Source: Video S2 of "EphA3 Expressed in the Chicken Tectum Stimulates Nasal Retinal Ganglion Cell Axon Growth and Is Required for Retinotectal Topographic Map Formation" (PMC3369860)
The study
The authors test, in chicken retinal cultures and in embryos, what the extracellular part of EphA3, a protein graded along the optic tectum, does to axons of retinal ganglion cells from the nasal and temporal retina.

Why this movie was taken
It is one of a set of coculture time-lapses. Pieces of nasal retina from chicken embryos (about 7 days of incubation) were added to sparse HEK293 cells on poly-L-lysine and laminin. The HEK293 cells stably carry EphA3ΔC-EGFP, the EphA3 ectodomain with EGFP replacing its cytoplasmic part; companion movies show control cells with membrane-targeted EGFP, and temporal axons. Imaging is grey-level phase contrast, started after 12 h of coculture, one picture every 3 min, 183 min in total. No fluorescence is shown. There is no scale bar or clock in the frames seen. The same sequence is presented three times: plain, then with a circle around the growth cones, then with the circle and the surroundings darkened.

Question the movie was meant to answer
How do nasal growth cones behave when they make contact with cells displaying the EphA3 ectodomain?

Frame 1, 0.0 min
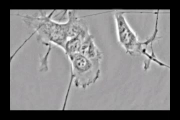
Nasal retinal ganglion cells are extending axons over laminin among HEK293 cells that display the EphA3 ectodomain. Each axon is tipped by a growth cone, whose actin-rich filopodia and lamellipodia explore the surroundings while microtubules consolidate the shaft behind. In chick, nasal axons are known to carry high levels of ephrin-As, which can bind EphA3 and signal back into the axon. Because EphA3ΔC lacks the kinase domain, the HEK cells cannot signal through it in the usual forward way, so the test is what the ectodomain does to the axon: contact could produce collapse and retreat, stalling, adhesion, or continued growth.

After 12 h of coculture, axons and cells are already intermingled. A flattened HEK cluster has a broad lamella with dense, probably ruffling, patches at its free edge, and a narrower HEK cell lies apart. Beside the cluster, a growth cone is spread into a fan on open laminin, its shaft leading back to the cluster margin; this spread form argues against full collapse now. A smaller growth cone lies near the lone cell, where several axons converge. Other axons run up to or along HEK cells, but one frame cannot show whether they are advancing, held or withdrawing, or what earlier contacts did.

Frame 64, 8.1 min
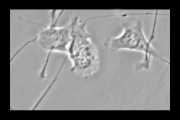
Over this interval the axons keep their hold on the laminin while the HEK cells do most of the moving. Beside the cluster, the nasal growth cone changes from a fan to a compact club, yet its tip ends slightly farther out. Narrowing during advance suggests consolidation or a brief pause rather than collapse with retreat, probably as peripheral actin shrinks and microtubules fill the neck.

The lone HEK cell spreads from a spindle into a triangle, and one corner now spans the neighbouring axons. Their small growth cone barely advances but spreads a lateral lamella, so shaft contact with this EphA3-bearing cell has not triggered withdrawal. Both growth cones remain mainly on laminin, leaving the response to direct growth-cone contact open.

The cluster loses its ruffled lower lamella and compacts, while an axon attached there swings sideways, probably pulled by cell contraction or axon tension. With pictures taken every 3 min, the real interval is probably longer than the labels imply.

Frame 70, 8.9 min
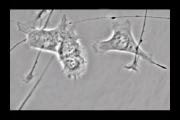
The nasal growth cone beside the cluster resumes exploring: its compact club opens into a small tip with short filopodia. Measured from neighbouring cells it advances only slightly, since most of the apparent shift is a change of framing; little more than one 3-min picture separates these views. Such quick re-spreading supports a reversible pause rather than lasting collapse, with actin protrusion probably restarting over adhesions to laminin.

Next to the lone HEK cell, the other growth cone makes almost no forward progress, but its lateral lamella narrows into opposed, filopodia-tipped arms. It is probably probing sideways while its shaft stays in contact with the EphA3-bearing cell. Beyond that cell, the thin strand that ran off across the laminin lets go: it now stops short, in a dense, tapered end, so it has probably detached and is recoiling. It could be an axon or a HEK process drawn out along the substrate, so it cannot count as a nasal response to EphA3.

The cluster puts out a thin, branched veil from its far end, and a nearby axon straightens, probably under tension. Neither growth cone near these cells makes clear new tip contact, so the main question remains open.

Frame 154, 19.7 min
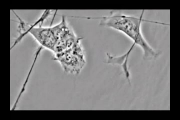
Both nasal axons near the cells gain ground, each in a different way. The one beside the cluster meets the neighbouring axon and joins it; the two shafts close into one thicker strand with a travelling, filopodia-bearing swelling, probably its growth cone advancing along the other axon through axon-axon adhesion. Its exit from open laminin is not a response to a HEK cell.

Near the lone cell, what looked like one growth cone divides. One part extends as a slim, dense tip, while the lateral arm raises a filopodium to the margin of the EphA3-bearing cell and spreads a lamella close along it. The arm does not condense or spring back; it stays spread as the HEK cell draws away. This brief touch, probably the first direct one, is therefore tolerated. The fork between the two parts climbs back up the shaft to that cell, which suggests two bundled axons unzipping rather than one growth cone splitting.

That HEK cell withdraws its free process and elongates along the axon. Its tapered end flattens into a small lamella, suggesting a HEK process rather than an axon tip. The cluster narrows as axons bundle at its corner, probably under tension.

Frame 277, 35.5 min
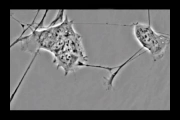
The system now gives its clearest test: a nasal growth cone meets the EphA3-bearing cluster and stays attached. The lateral branch first crosses laminin with a broad, filopodia-tipped lamella. Its leading edge touches the cluster's margin, and within about one or two pictures the lamella condenses into a dense wedge. The wedge first draws back from the margin by about a third of a nuclear width, held to the cell by a thin process, then advances again. Within about 10 min of real time it has slid past the cell edge, as the shaft behind straightens. The sudden condensation and small recoil look like the start of collapse, but the unbroken link and the re-advance suggest adhesion under tension, possibly through ephrin-A binding EphA3. Whether it lasts remains open.

The other tip stays on laminin and reopens a small fan, so the compaction is local to the contacting tip. The two shafts can now be followed separately back to the lone HEK cell, crossing one another, as expected of two axons. That HEK cell retracts its long processes and becomes compact, which may have shifted these shafts.

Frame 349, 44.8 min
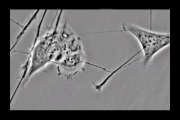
The nasal growth cone's contact with the EphA3-bearing cluster holds: the axon neither lets go nor springs back, although its tip changes. The dense wedge persists briefly against the cell margin, then disappears there while the shaft still runs up to that edge. The tip has probably moved onto or beneath the HEK cell, or been covered as the cell spread. Late in the interval a thin dark line appears under that cell's nucleus, running to the notch with its neighbour; it could be the shaft showing through, which would put the tip well across the cell, or a HEK cell border. The exposed shaft shortens a little and thins, but the cluster's edge also shifts toward the axon, so this is not evidence of retraction. Sustained attachment makes the collapse option raised earlier less likely and fits adhesion, though growth and stalling cannot yet be separated.

The other tip, still on laminin, advances and ends as a compact head with short filopodia. Its sister's attachment therefore does not stop it.

The cluster elongates along neighbouring axons and then spreads a ruffled lamella on its free side. The lone cell re-extends its processes, one along a thin axon, probably using axons as well as laminin for traction.

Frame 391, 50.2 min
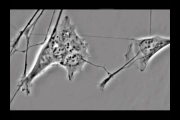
The nasal axon stays attached to the EphA3-bearing cluster, but the tension described earlier has eased. Its shaft goes from nearly straight to kinked and can now be followed a little inside the cluster's outline, so the tip is probably on or beneath the HEK cell. The slack argues against ongoing retraction; the axon could have lengthened, or its anchor points could have moved closer together. The tip remains hidden, so growth and stalling cannot be separated.

The sister growth cone, still on laminin, first opens a fan with long filopodia, then narrows to a brush-like tip that pulls back slightly. As it touches no HEK cell, this small withdrawal is not a response to direct tip contact, and may be ordinary pausing.

The cluster withdraws its ruffled lower lamella to a spike, spreads at both ends, and draws its flank away from an axon that remains joined at its lower corner. The lone cell retracts toward its body, and the thin strand reaching it pivots along, suggesting adhesion that transmits HEK-cell traction.

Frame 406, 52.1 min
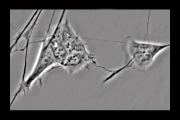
The nasal axon remains attached to the EphA3-bearing cluster while the HEK cells remodel around it. The cluster sends a ruffled, spiky protrusion from its flank out along the attached shaft, while its lower spike shrinks away. The exposed shaft shortens mainly because the HEK edge advances over it. The shaft stays kinked and does not spring back, so contact is holding without obvious pulling, perhaps helped by EphA3–ephrin-A binding.

On the far side of the cluster, beside its tapered corner, a short dense process comes out onto laminin that was bare and lengthens over one or two pictures. It could be a HEK filopodium, or the hidden growth cone emerging after crossing the cells; no link to the shaft can be seen. The ruffled tip beyond that corner withdraws at the same time.

The sister growth cone, on laminin, loses its brush of filopodia, tapers to a dense point and pulls back further. This goes beyond the slight withdrawal seen earlier and could be a longer pause or early collapse. Its tip touches no HEK cell, but axonal tension or shaft contact could contribute.

The lone HEK cell draws in its lower process, spreads a rounded lamella and moves toward the fork, overlapping the two shafts. The fork shifts toward it, probably under traction, and the thin axon above it tilts too.

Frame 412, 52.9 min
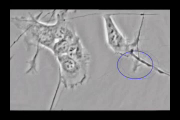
Nothing new happened to the cells here: the sequence has returned to its start for the circled showing, so the nasal axon did not let go of the EphA3-bearing cluster. The first run ends with its shaft still joined to the cluster and its sister growth cone tapered on laminin. If that run covers the full 183 min, each labelled minute stands for about 3.6 real ones, and contact lasted about 75 min. Such persistence argues against collapse with rapid retreat and favours lasting adhesion, possibly through EphA3–ephrin-A binding, although the hidden tip may have grown or stalled.

The circle marks the small, branched growth cone beside the lone HEK cell, near converging axons, as the one to follow. It starts on laminin, clear of the cluster, so its later attachment is a contact it makes during the recording. The fan-shaped growth cone beside the cluster is not circled, and its early compaction probably is not the intended test.

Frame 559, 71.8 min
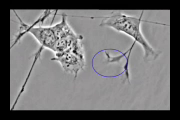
The circled showing replays the cells' approach phase: the followed nasal growth cone explores laminin and has not yet touched the EphA3-bearing cluster. Its tip first opens into opposed arms. The arm facing the cluster raises a filopodium to the lone HEK cell's margin and spreads a thin, probably actin-rich lamella close along it; it neither condenses nor springs back there. As that cell draws away, the lamella reaches toward the cluster and narrows to a denser tip with one prominent filopodium, while its partner grows on as a slim tip. The gap to the cluster stays open, so this compaction precedes contact with the cluster and weakens any reading of later condensation alone as collapse, although the brush with the lone EphA3-bearing cell came shortly before.

The fork starts at the tip and travels back to the lone HEK cell, supporting two bundled axons unzipping over one growth cone splitting.

Beyond that cell, the dense strand thins, then detaches and shortens to a tapered end. It could be an axon or a HEK process, so it cannot count as a nasal response to EphA3.

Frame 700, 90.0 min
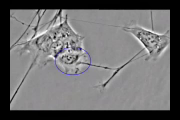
The replay follows the nasal growth cone from exploration to attachment. It first spreads filopodia and a thin, probably actin-rich lamella over laminin, and only when the leading edge reaches the EphA3-bearing cluster does that lamella condense into a dense wedge, as its shaft straightens. Local collapse may begin here, but the tip does not let go: the wedge shifts inward, then is lost against the HEK cell as that cell flattens around it. The shaft can still be followed a short way inside the cell's outline. Holding on fits adhesion, possibly EphA3 binding axonal ephrin-A, though laminin or other contacts could contribute. The circle now sits over that HEK cell, placing the tip there, but it does not show whether the tip is growing or stalled.

The sister axon continues advancing on laminin, while behind the fork the two shafts draw back together, probably re-zipping under tension as the lone HEK cell rounds up and then re-extends. Attachment thus does not halt the neighbouring axon.

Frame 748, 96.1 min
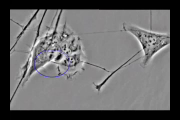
The nasal axon is probably growing across the EphA3-bearing cells rather than stalling where it attached. The circle moves from one HEK cell, with its conspicuous nucleus, to the junction with its neighbour, while that nucleus shifts much less. This is the authors' tracking, not an independent view of the tip, but it favours continued growth over the stall left open earlier. A thin dark line then shows from that junction back beneath the nucleus, on the path such a shaft would take; it could be the axon seen through the cell, or a cell border. At the junction a small dense patch enlarges into a wedge, which could be the growth cone or thickened HEK margin. The exposed shaft stays attached and shortens without springing back, as the fork shifts toward the cluster, probably under tension or as HEK cells remodel around it.

The two HEK cells draw an arched notch between them, and the cluster's corner extends along the adjacent axon, probably using it for traction. On laminin, the sister growth cone gains a little ground early, then slows as its filopodia shorten. The lone HEK cell's thin veil shrinks to a spike.

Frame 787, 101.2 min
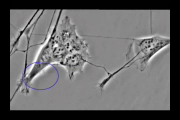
The nasal axon keeps its hold on the EphA3-bearing cluster, and its growth cone is probably still travelling across these cells. The authors' circle slides steadily from the junction between two HEK cells to the far tapered corner, well beyond that corner's own movement. The dense patch at the junction stays behind as a small spot in the notch, so it was probably HEK margin rather than the growth cone suggested earlier. A ruffled, spiky tip emerges past the corner along the neighbouring axon; it could be the growth cone coming out or HEK lamella. The exposed shaft becomes kinked without withdrawing, so tension has eased.

The HEK cell around it narrows into a thick, dense taper, freeing its flank from the adjacent axon except for a thin strand, probably through contraction, while the cluster spreads a spiky lamella at its opposite end. On laminin, the sister growth cone opens a small fan, then narrows and pulls back toward the fork. The lone HEK cell retracts its pointed process and forms a thin veil.

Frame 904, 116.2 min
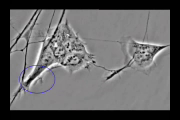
The nasal growth cone has probably crossed the EphA3-bearing cells and is coming out onto laminin. A small, forked, filopodium-like process now shows beside the tapered HEK corner, near the centre of the authors' circle, where the substrate was bare before. Its link to the followed shaft is hidden, so it could instead be a HEK retraction fibre. If it is the growth cone, the response is attachment followed by growth across the cells, not collapse. The ruffled tip beyond the corner has withdrawn, so it was probably HEK lamella rather than the emerging growth cone suggested earlier. On the near side, the shaft stays joined as the cluster's spiky protrusion advances along it.

The sister growth cone, away from any HEK cell, tapers to a dense point and retracts toward the fork, so withdrawal here does not require tip contact with EphA3-bearing cells.

All this happens at the start; the final image is then held, so the later stillness does not mean the axon stalled.

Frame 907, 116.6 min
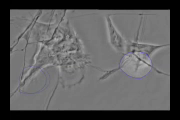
No new cell behaviour occurs here: the sequence returns to its start for the third showing, and this image briefly mixes the end of the last run with the beginning of the next. The tapered HEK corner and pointed sister axon belong to the end; the cluster's broad lower lamella and the circled, branched growth cone beside the lone HEK cell belong to the start. The seemingly doubled or faded structures therefore do not mean that cells spread, divided or withdrew, and loss of the small forked process is not evidence of retraction.

Seen together, the two circle positions summarise the authors' reading: the nasal growth cone begins on laminin, clear of the EphA3-bearing cluster, and ends near the cluster's far corner. Collapse with retreat would not give that path, whereas attachment followed by growth across the cells would. Because the tip was hidden for much of the crossing, this still rests partly on their tracking.

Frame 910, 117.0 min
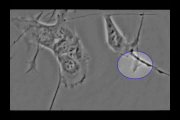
The cells do nothing new here: the mixed image has cleared and the recording is back at its beginning, so the lone HEK cell's apparent narrowing and the loss of the processes around it are not retraction.

This clean view shows the followed nasal axon before the test contact. Its growth cone stands on laminin as a short stalk with a side arm, well short of the EphA3-bearing cluster, and is probably exploring in more than one direction with actin-based protrusions. A thin line runs back from it, across the thick neighbouring strand, to the axon meeting the lone HEK cell's foot. This is probably its shaft. The strand, an axon or a HEK process, would then have been crossed instead of followed, and the growth cone may have met an EphA3-bearing cell before recording began. If so, that earlier meeting left a growth cone able to explore, though one frame cannot show how it responded then.

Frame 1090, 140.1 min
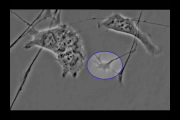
The followed nasal growth cone is closing on the EphA3-bearing cluster but has not visibly made contact with it. At first it mostly changes shape in place, from a narrow taper to a tip with opposed arms. It then swings sideways, raising a filopodium to the lone HEK cell's margin and spreading close along it, and leaves without condensing there or springing back. Advancing toward the cluster, its thin lamella condenses into a dense, branched-tipped stalk, then reopens as a fan whose filopodia almost span the remaining gap. Compaction on laminin is therefore reversible, probably through local actin loss and renewed protrusion. The turn could be attraction or ordinary wandering; one axon cannot decide, and the sister keeps its own course.

As the lone HEK cell draws away from the fork, the followed shaft is left thin and sharply kinked, passing across the sister before bending toward the cluster. This strengthens the case for two separate axons that unzipped, and the kink suggests slack or a local adhesion. Meanwhile, the cluster withdraws its broad lower lamella to dense spikes, so most of the approach is the axon's own growth.

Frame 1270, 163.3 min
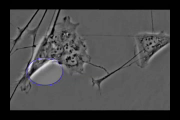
The nasal growth cone makes contact with the EphA3-bearing cluster, stays attached, and is probably growing across it. Its fan reaches the margin with filopodia leading, then condenses into a dense, haloed wedge. The wedge recoils slightly while a thin process holds the cell, then advances on a straightening shaft and passes inside the margin, beside the HEK nucleus. Peripheral actin has probably been lost and the tip has thickened under tension, but holding on and moving inward favours adhesion over full collapse.

Beyond that nucleus the tip merges with HEK texture. A thin line briefly shows beneath the nucleus, possibly the shaft, while the authors' circle passes the junction and reaches the far tapered corner. If each showing spans the full 183 min, this path of roughly three to four nuclear widths takes about an hour, plausible for ordinary axon growth. The dense patch in the notch shrinks to a spot as the circle moves on, so its identity stays uncertain.

The sister axon narrows, then reopens a small fan on laminin. The two shafts zip together toward its tip, probably through axon-axon adhesion. That shortens the exposed branch, so the shortening is not evidence of retraction.

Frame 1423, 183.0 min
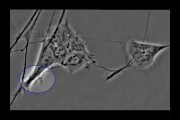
The followed nasal growth cone has probably crossed the EphA3-bearing cluster and is exploring laminin on its far side. Beside the tapered HEK corner, where the substrate was bare, a small dense tuft appears and lengthens into a two-armed process like growth-cone filopodia. Because it grows onto ground no cell visibly occupied, the retraction fibre suggested earlier is less likely. A HEK filopodium remains possible, as the link to the shaft is hidden. On the entry side the shaft is still attached, so contact has caused no lasting collapse or retreat.

The sister growth cone, touching no HEK cell, loses its fan and tapers to a dense, slightly withdrawn tip, again showing that such narrowing does not require EphA3 contact.

The recording then stops on its last picture. Crossing fits nasal axons growing through rostral tectum, where EphAs are highest in chick, toward caudal targets. Yet in other assays most naive nasal axons stop at a field of printed EphA3, though those already exposed to it can become insensitive (PMC5517148). One axon cannot separate growth promotion from permissiveness or prior adaptation.

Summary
Nasal retinal axons grow by protruding actin-rich growth cones that grip laminin, while the shaft behind carries tension and can zip onto neighbouring axons. Here they meet HEK293 cells displaying the EphA3 ectodomain, which can bind axonal ephrin-As but cannot send kinase-dependent forward signals into the HEK cells. One recording is shown three times (starting at 0, about 53 and about 117 min on the labels), so label times are not real elapsed times; one labelled minute is about 3.6 real ones while the cells move.

The followed growth cone starts on laminin near the lone HEK cell (0.0, 117.0 min), brushes that cell's margin without condensing as it separates from a sister axon, and approaches the cluster (19.7, 71.8, 140.1 min). On contact its lamella condenses into a wedge that recoils slightly, still linked to the cell, then moves inward (35.5, 90.0, 163.3 min). Its tip then disappears against the HEK cells while the authors' circle travels across them (90–101, about 163 min). Finally a small process appears on laminin at the far corner (52.1, 116.2, 163–183 min). The HEK cells move and contract throughout, and the sister axon advances, then tapers and withdraws slightly.

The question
The movie answers partly. This nasal growth cone condenses on touching the EphA3-bearing cluster, with a slight recoil, but neither lets go nor retreats. It stays attached for about 75 min of real time and probably grows across to laminin beyond. Attachment is direct evidence: the wedge forms near 31.5, 82.5 and 146 min, and the shaft is still joined at 44.8 and 183.0 min. Crossing is less certain, because the tip is hidden and its path rests on the authors' circle; a thin line beneath the HEK nucleus (44.8, 96.1 min) and the forked process at 183.0 min support it without proving a link to the shaft. The three showings are one event. In the companion recordings, a nasal growth cone touches an EGFP control cell and pulls away, while a temporal one stays against EphA3ΔC cells. This contrast fits an EphA3-dependent hold, but single axons cannot prove specificity or that EphA3 promotes growth. In another assay most naive nasal axons stopped at printed EphA3, and earlier exposure made them insensitive (PMC5517148).

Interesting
1. The growth cone loses its lamella at the cluster yet keeps its hold (35.5, 163.3 min), but stayed spread beside the lone HEK cell (19.7 min). Brief, local actin loss may be coupled to adhesion. I am confident of the shape change, less of the cause, since similar narrowing occurs on laminin. Test: image labelled actin and microtubules on EphA3ΔC and control cells, with ephrin-As removed from axons.

2. The two shafts unzip and later re-zip behind the tips (71.8, 163.3 min), while the sister tapers and withdraws without tip contact with a HEK cell. Axon-axon adhesion and tension may redistribute force between neighbours. Confidence is moderate for zipping, low for a link to the withdrawal. Test: cut one shaft by laser, or block axonal adhesion molecules such as L1.

3. A HEK protrusion advances along the attached shaft (52.1, 116.2 min), so the contact may also guide the HEK cell. The protrusion is clear, but an EphA3 role is speculative. Test: compare protrusion rates with EGFP control cells, and with soluble ephrin-A5 occupying EphA3.

